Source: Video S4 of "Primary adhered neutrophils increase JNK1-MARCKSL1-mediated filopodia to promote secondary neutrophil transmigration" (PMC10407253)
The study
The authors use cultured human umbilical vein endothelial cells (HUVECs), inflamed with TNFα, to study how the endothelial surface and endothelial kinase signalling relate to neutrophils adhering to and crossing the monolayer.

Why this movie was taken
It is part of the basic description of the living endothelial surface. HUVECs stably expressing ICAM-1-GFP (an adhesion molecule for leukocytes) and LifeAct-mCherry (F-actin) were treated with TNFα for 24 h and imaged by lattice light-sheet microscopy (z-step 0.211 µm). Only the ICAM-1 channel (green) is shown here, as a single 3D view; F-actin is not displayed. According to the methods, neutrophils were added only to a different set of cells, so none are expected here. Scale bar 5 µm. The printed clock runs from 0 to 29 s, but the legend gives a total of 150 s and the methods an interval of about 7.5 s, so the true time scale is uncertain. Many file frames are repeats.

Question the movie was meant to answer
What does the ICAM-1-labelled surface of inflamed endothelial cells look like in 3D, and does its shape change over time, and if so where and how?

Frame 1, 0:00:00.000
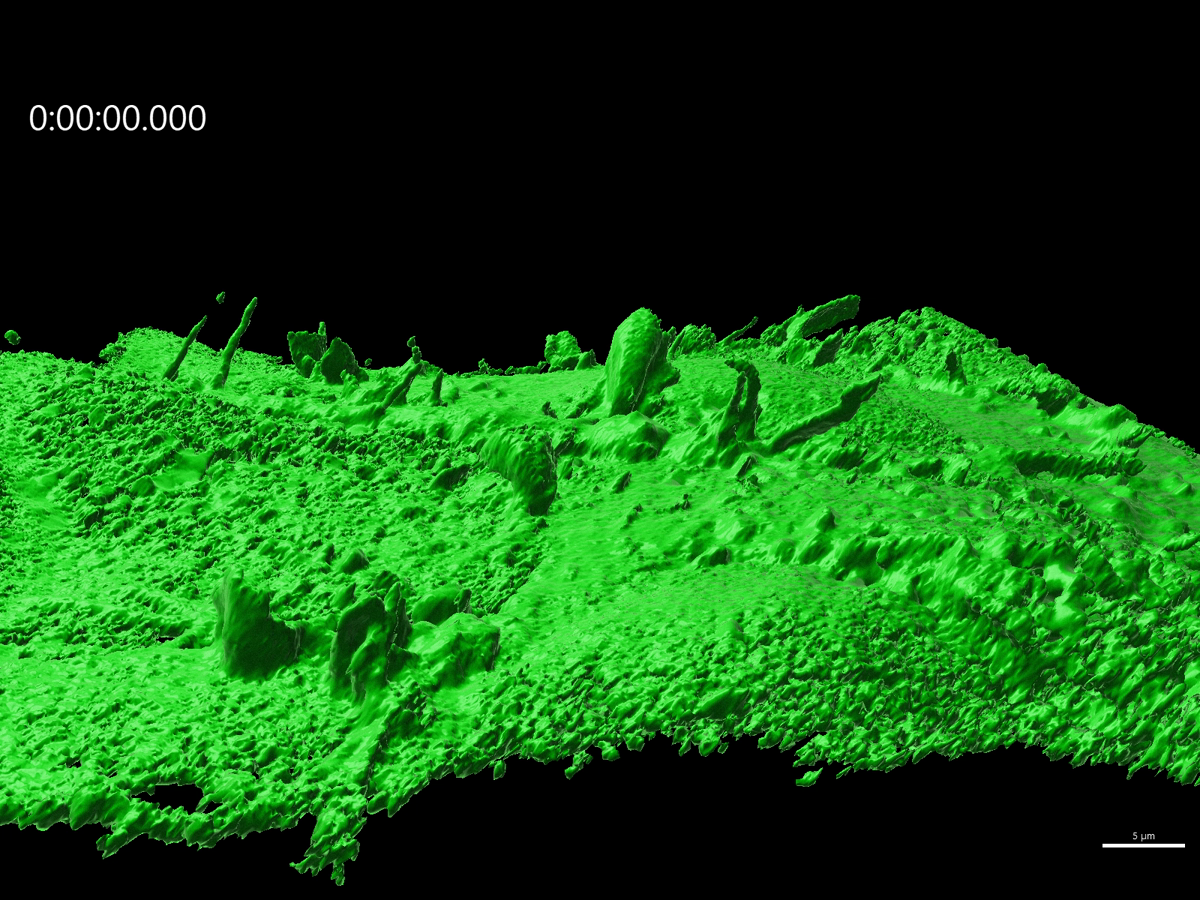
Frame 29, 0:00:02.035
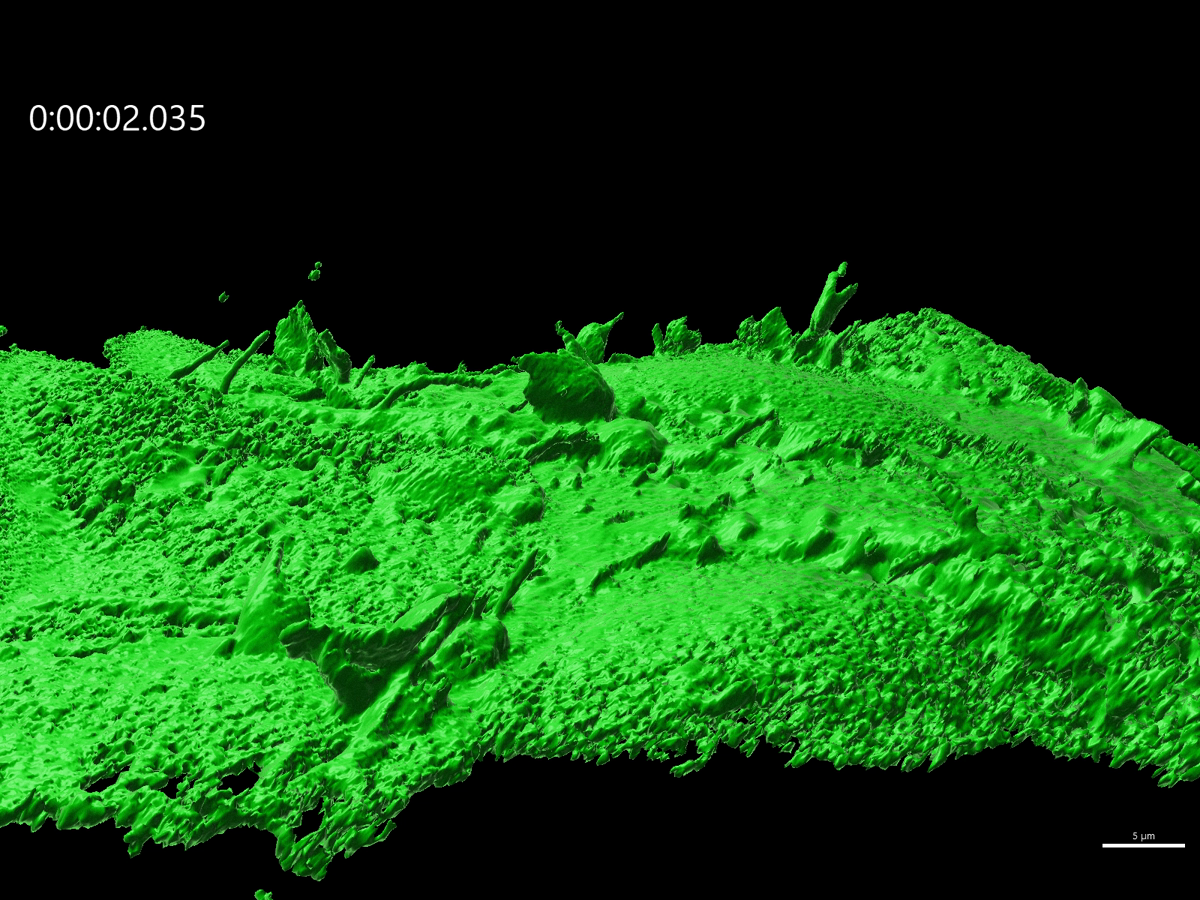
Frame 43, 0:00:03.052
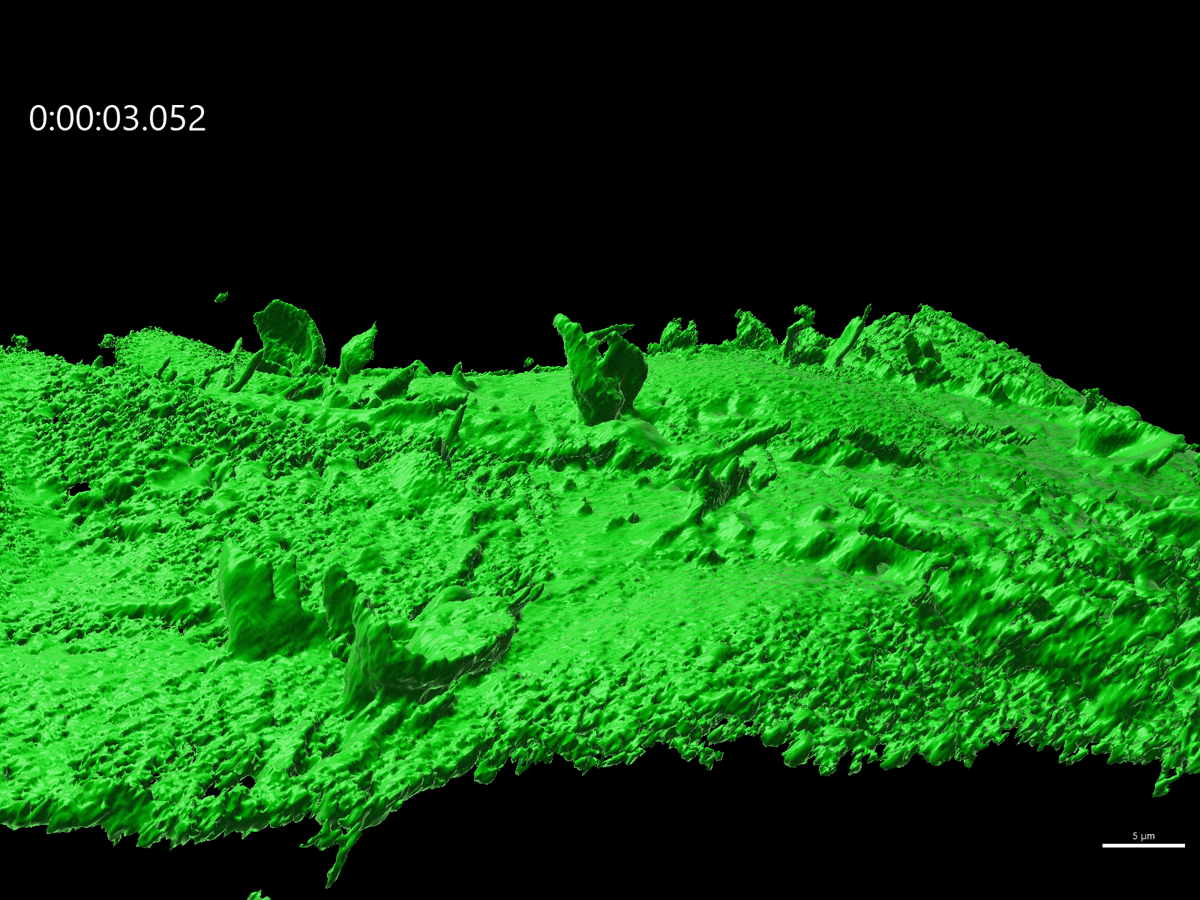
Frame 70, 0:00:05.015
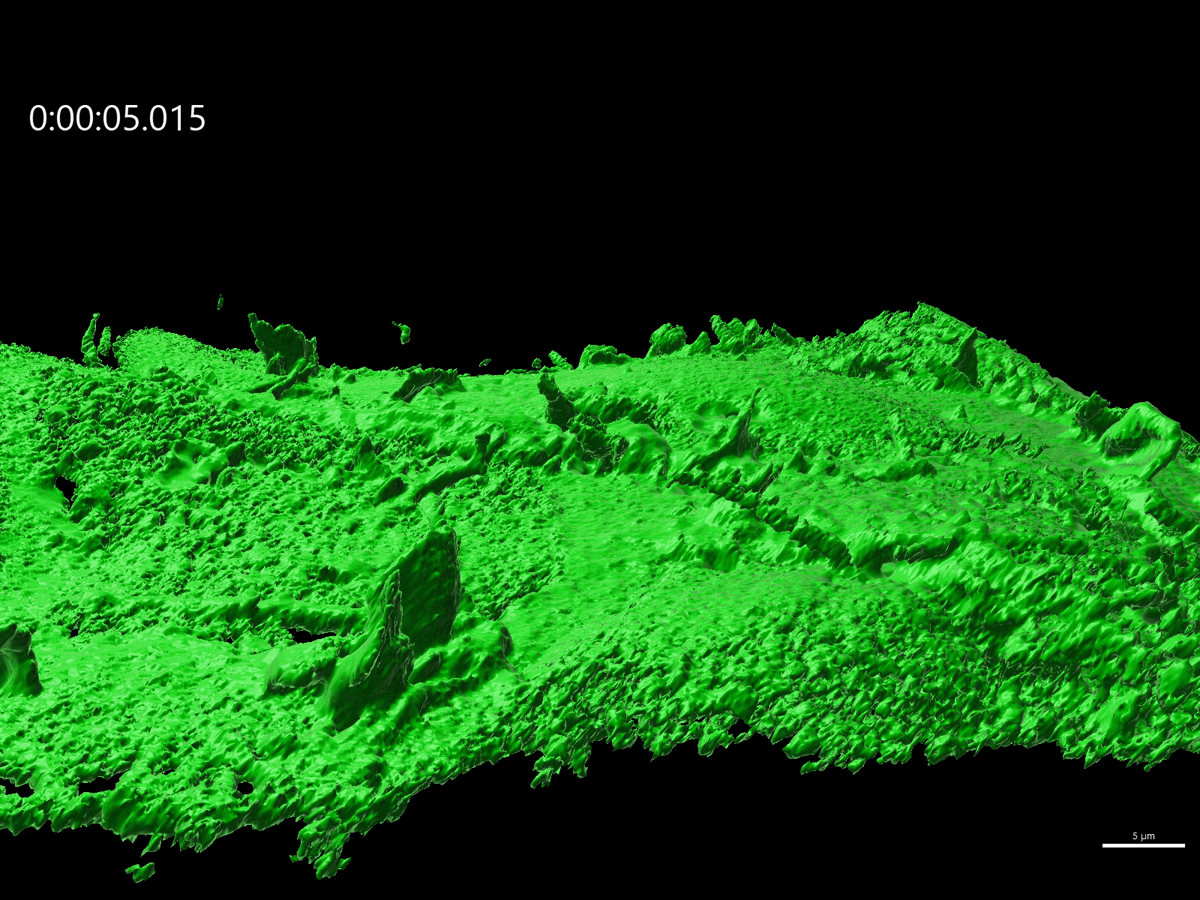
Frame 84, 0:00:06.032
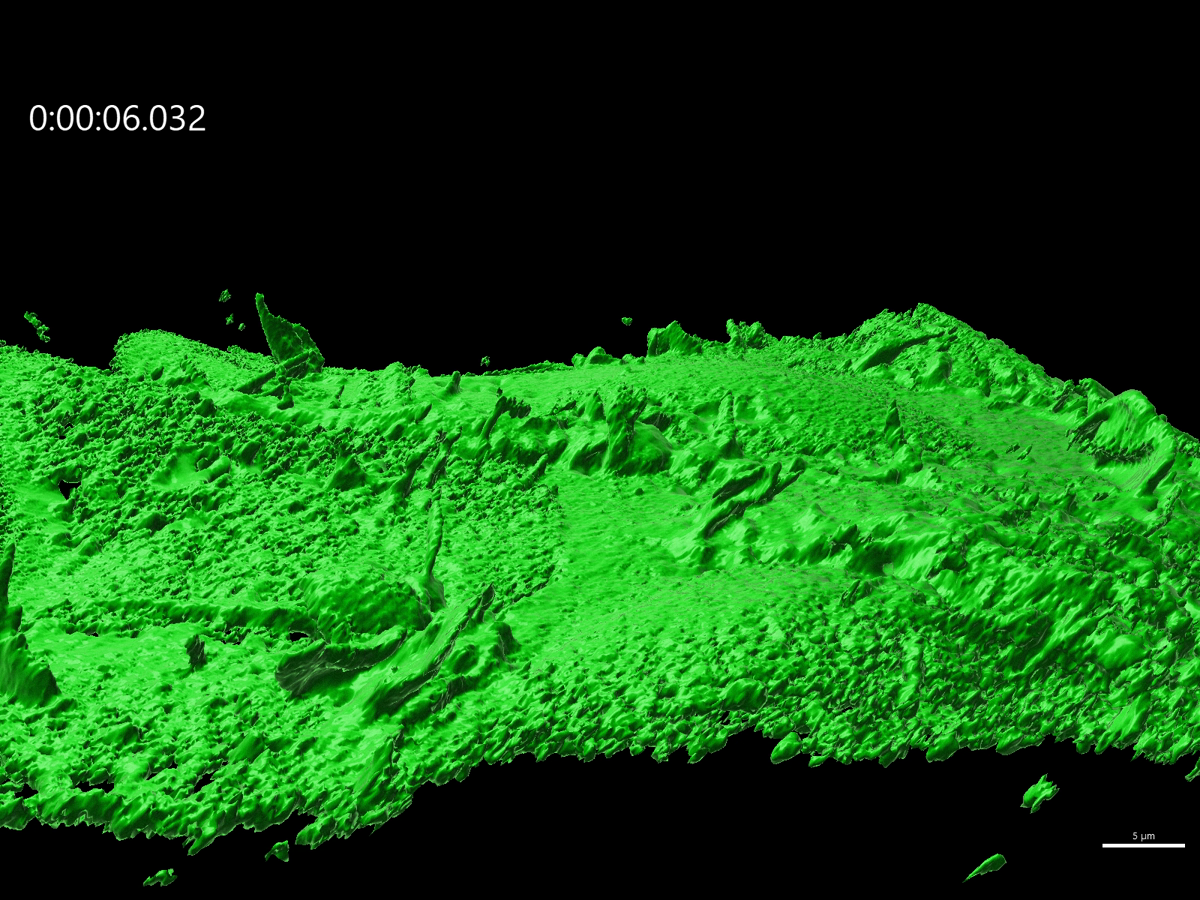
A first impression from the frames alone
The 20 µm wall rises along a texture boundary that was already present long before. Seen: a low step or ridge separates smoother from bumpier membrane in the early volumes (frames 1-92) and again around frames 180-206. The later pointed fold, creased sheet, thin ridge and tall wall (frames 249-373) stand on or very near this same line. Inference: the wall's position may be set by a lasting structure such as a cell-cell border or an overlap of two cells, so it would be a junction-linked lamellipodium rather than a randomly placed dorsal ruffle. Junction-associated intermittent lamellipodia are known in endothelium, but one this tall and raised into the apical space would be unusual. The notes treat the wall as growing from a ridge left by the previous ruffle and do not link it to the older boundary.

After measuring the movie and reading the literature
Tall membrane wall rises beside a long-standing actin edge
In one recording of inflamed blood-vessel lining cells, a single membrane wall about 20 micrometres wide rose at a line that was already visible in the first volumes and that lies along the edge of a continuous actin sheet, but nothing in the recording shows whether this line is a border between two cells or whether it caused the wall.

Two tests this finding needs could not be run: there is no junction marker or mosaic label in this recording, and only surface renderings are available, so distances are projected, not three-dimensional. The claim is therefore limited to one wall, one line and one recording.

Within those limits the first reader's observation is right. A line crosses the left foreground from the first volume. The ICAM-1 surface is coarser behind it and smoother in front (24 of 24 volumes). Change-point medians place it at rows 634-642 through volumes 1-22, with vertical drift under half a pixel. From about volume 18, small pointed folds, a creased sheet and a ridge appear on it, then a wall nominally 20-23 µm wide. In 4 of 4 wall volumes the base lies within about 1.2 µm of the line.

The companion movies S3 and S5 show F-actin in the same volumes. A continuous actin sheet ends just below the line on screen, facing an actin-poor window crossed by strands that reach a second cable at the front. At volume 25 the wall's actin base sits on this rim. That the line in ICAM-1 and the rim are one structure is inference; the 30 px offset may come from the oblique view.

Several measurements limit a causal reading. The line carried no segmented sheet between x 30 and 200 for 17 volumes. Of 27 dark objects in the left foreground in volumes 18-30, only 12 stand on the line and 15 at the front. The rim shifts by about 1 µm early on, and the wall's base moves about 1 µm back in volumes 27-28. A control slab gives equally sharp change points. Chance coincidence for a single wall is roughly 15%. I put 0.7 on the edge having set the position.

Whether the edge is a cell-cell border is open. Occasional holes in ICAM-1 along the line favour it; crossing strands and otherwise continuous ICAM-1 suit an actin arc inside one cell. In the one independent recording (S1/S2, neutrophils present), protrusions cluster along a groove near coloured cells, but there is no such wall.

The source paper presents S3-S5 as evidence for filopodia; the text read and Figure 1B do not describe this wall. The same laboratory described finger- to flap-like junctional protrusions with ICAM-1 in TNF-treated HUVEC and separated them from JAILs (PMC8437435). This wall is most economically a large case of that class. What remains new is its visible relation to an actin rim beside an actin-poor window, seen once.

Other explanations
1) Edge inside one cell: an actin arc behind a thin actin-poor lamella with radial fibres, carrying a dorsal ruffle. For: parallel strands, mostly continuous ICAM-1. Against: holes and texture change on the line. About 0.4; needs VE-cadherin, PECAM-1 or mosaic label, none available.
2) A dorsal ruffle placed at random. For: n = 1, roughly 15% chance coincidence, 15 of 27 objects elsewhere, 17 sheet-free volumes on that stretch. Against: folds on the line from volume 18 onward. About 0.2-0.25.
3) Ridge left by the preceding ruffle. Folds in volumes 18-24 do lead into the wall, so this can be the immediate cause; it does not explain the line in volumes 1-10. Compatible with the main explanation, not separable here.
4) Rendering artefact. The window is low actin under a surface threshold, not a proven hole. The wall appears in both channels without vertical drift; under 0.05 for the wall.
5) JAIL: lamellipodia at sites of low VE-cadherin that overlap the neighbour (PMC12454053). The JMP authors separate apical JMPs from JAILs (PMC8437435). Upright form suits JMP better; VE-cadherin needed.

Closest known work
Nearest, opened in part: PMC8437435, same lab, TNF-treated HUVEC, lattice light sheet: finger- to flap-like apical protrusions at junctions (JMPs) carrying ICAM-1 and PECAM-1, VE-cadherin at the base, Arp2/3- and Rac1-dependent, asymmetric between neighbours. Same: apical ICAM-1 sheets at fixed lines, without needing neutrophils. Left as new: one wall about 20 µm wide seen at the rim of an actin sheet beside a strand-crossed, actin-poor window; the junction is unproven here.
PMC12454053 (opened in part): TNF-induced gap/JAIL cycles, Arp2/3-driven lamellipodia restoring VE-cadherin adhesion; upright walls not described in the passages read.
PMC7815704 (JAIL review, word search only): nothing on apical walls; the one passage returned concerns another topic.
PMC4320108 (abstract; word search empty). PMC6119192 (abstract). PMC8042924 (abstract).
PMC10407253: source, opened.

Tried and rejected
Maximum-step search over a wide row range found the line in only 41% of strips (chance 15%), so brightness alone is weak. A control slab behind (rows 430-560) also gives tight change points (median row 512.5, R2 0.61), so a change point alone is not specific; the line rests on persistence, texture and the actin rim. Horizontal registration failed. The black-run actin-edge detector is disturbed by bridging strands and holes (column medians 671-719); only the less masked columns and the kymograph were used. Rejected: 'every late fold stands on the line' (12 of 27 do). Rejected: 'the wall stays exactly on the rim' (it moves about 1 µm back in volumes 27-28).

